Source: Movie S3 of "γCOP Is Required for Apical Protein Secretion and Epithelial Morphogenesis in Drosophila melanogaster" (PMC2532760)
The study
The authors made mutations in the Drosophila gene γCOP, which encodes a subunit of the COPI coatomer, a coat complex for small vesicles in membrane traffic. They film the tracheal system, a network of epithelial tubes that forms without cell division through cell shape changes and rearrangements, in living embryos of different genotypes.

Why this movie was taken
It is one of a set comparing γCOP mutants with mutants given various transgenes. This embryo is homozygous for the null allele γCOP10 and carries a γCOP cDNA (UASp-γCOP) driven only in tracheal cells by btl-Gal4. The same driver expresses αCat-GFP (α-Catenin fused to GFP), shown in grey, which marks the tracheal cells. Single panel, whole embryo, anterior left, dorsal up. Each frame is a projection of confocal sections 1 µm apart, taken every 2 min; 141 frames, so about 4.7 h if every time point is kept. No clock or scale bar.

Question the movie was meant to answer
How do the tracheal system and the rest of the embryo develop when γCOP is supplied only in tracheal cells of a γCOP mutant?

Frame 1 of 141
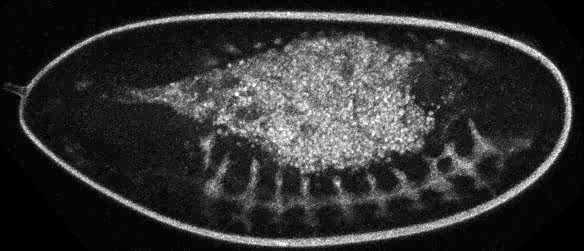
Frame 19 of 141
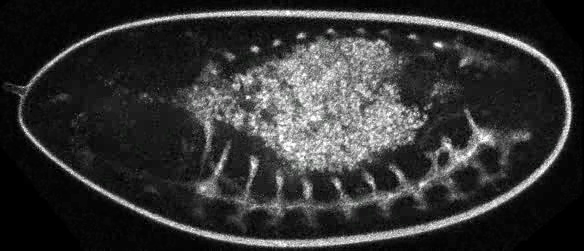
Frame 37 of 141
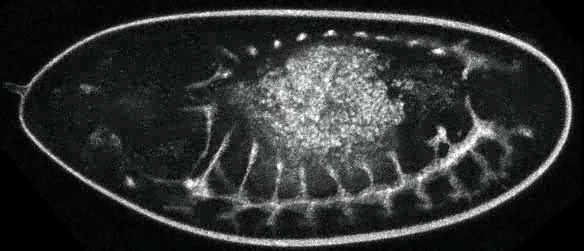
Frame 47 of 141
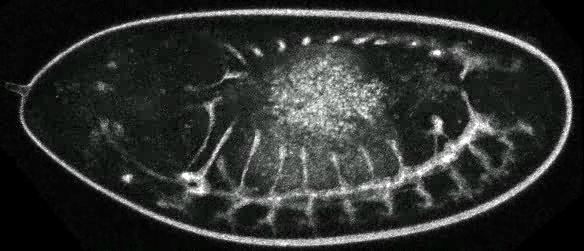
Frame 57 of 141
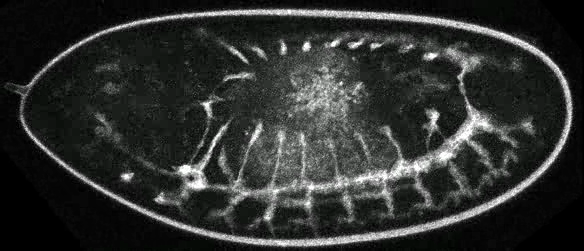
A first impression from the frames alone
Two neighbouring dorsal branches appear merged into one tip with two stalks. Seen: at frame 1 a closed window lies between the trunk and a second, more dorsal αCat-GFP link. By frames 41-47 this is one compact tip on two thin legs reaching separate trunk sites. Both legs persist while the tip elongates and later joins one stub from the other side (about frame 121). Inference: branches from adjacent segments adhered to each other dorsally as well as through the trunk, giving a duplicate anastomosis, before filming began. Two segments may then share one midline partner. Fusion cells normally join like with like across the midline, so this could be a lateral partner error. Overlap in projection seems less likely because the tip stays single for about 4.7 h. The cause could be γCOP dosage, crowding from slow closure, or normal variation.

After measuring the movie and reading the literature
Two neighbouring fly airway branches share one tip
In one of four filmed fly embryos, two airway branches from neighbouring segments appear joined at their tips from the first frame and then grow as one branch on two stalks that meets one branch from the other side, a wiring deviation already described in larvae, including normal ones.

What could not be tested comes first: there are no z-sections, lumen or fusion-cell labels, so a true anastomosis is inferred, and with one case among four embryos (one per genotype) no cause or frequency can be assigned.

Dorsal branches of the fly trachea grow up each flank, one per segment, and each normally joins its mirror partner at the dorsal midline (stated). In this embryo, which has gammaCOP supplied only in tracheal cells, two neighbouring near-side branches in front of the posterior trunk hook behave differently. At frame 1 their short tips are already linked and enclose a dark window above the trunk. Over about 40 frames the anterior tip is drawn in, leaving one compact tip on two thin legs. The legs were separate at 8 of 8 measured frames, 1-121, and remain visible to the end, faintly. The shared tip carries 2.1-3.3 times the signal of five other tips at frame 46 and 1.6-1.7 times that of two others at frame 81, which fits two sets of tip cells, though no nuclei are visible. It becomes continuous with one far-side stub at about frames 117-121, while the next stub forward stays unpaired.

By eye, the other three embryos have eight near-side branches in this stretch; this one has seven tips. An automatic count was too noisy to confirm this, and the automatic leg test had a poor control. None of the three other near sides shows a shared tip. Far-side feet are mostly out of view.

Projection overlap is unlikely because the tips converge and then move together, and a terminal branch posing as a leg is unlikely because both legs exist at frame 1. As for cause, slow closure is a poor candidate: the link comes before closure stalls, and embryos S1 and S4 fail to close without it. A transgene effect is possible but untested.

The paper calls this tracheal system normal in the movie legend. Its Figure 4C shows the double-legged tip without comment; Figures 5 and 6 do not include this genotype. The configuration is known: a larval Rab study describes 'misfused' dorsal branches joined to a neighbouring segment, some also joined across the midline, and reports the deviations in controls and wild-type Oregon-R too.

So the observation holds, and lateral partner error is its best reading. It is a single embryonic example of a known, sporadic variant. What is left as new is modest: the link is present early and persists as the joined branches elongate.

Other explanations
1. Projection overlap of two unlinked branches: against, tips converge, elongate and move as one for over 4 h and both legs end at one junction; not excluded without z-sections; about 0.08. 2. One leg is a terminal branch growing down from a single tip, as may be seen late in S2: against, both legs are thick at frame 1, the shared tip carries about twice the signal of single tips, and the visual count is one short; about 0.04. 3. One branch with a split base: against the two tips at frame 1 and the count; about 0.03. 4. Cause is btl-driven gammaCOP or the AlphaCat-GFP load: n = 1, untested; AlphaCat-GFP is in all four movies and the feature in one; about 0.15 as cause. 5. Cause is crowding by slow closure: S1 and S4 also fail to close without it, and the link comes first; about 0.1 as cause.

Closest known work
PMC7056964 (opened) is nearest: third-instar larvae, Rab knockdowns; 'misfused DBs' join laterally to the dorsal branch of the previous or next segment or diagonally, some also to a contralateral branch, and all classes of deviation sometimes occur in controls and wild-type Oregon-R. Same: topology, including a double partner. Left as new: one live embryonic view in which the link is present early, before midline contact, and the two branches then lengthen a common shaft. PMC5117212 (passages opened): tip-cell roles and normal midline fusion; no same-side fusion in the passages read. PMC2276865 (word search only): gammaCOP tube expansion; nothing on dorsal-branch misfusion returned.

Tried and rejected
Automatic two-peak leg count as proof (control 38 of 120). Automatic branch count (11, 11, 11, 10 peaks, noisy). Frame-93 leg intensities (snapped onto other structures). Shaft-against-stalk comparison, replaced by tip against tips. The hollow far-side partner at frames 93-105 as a second merged pair: the far side keeps 8 separate tips. The branched foot of one S4 branch: it resolves into separate single-stalk branches.

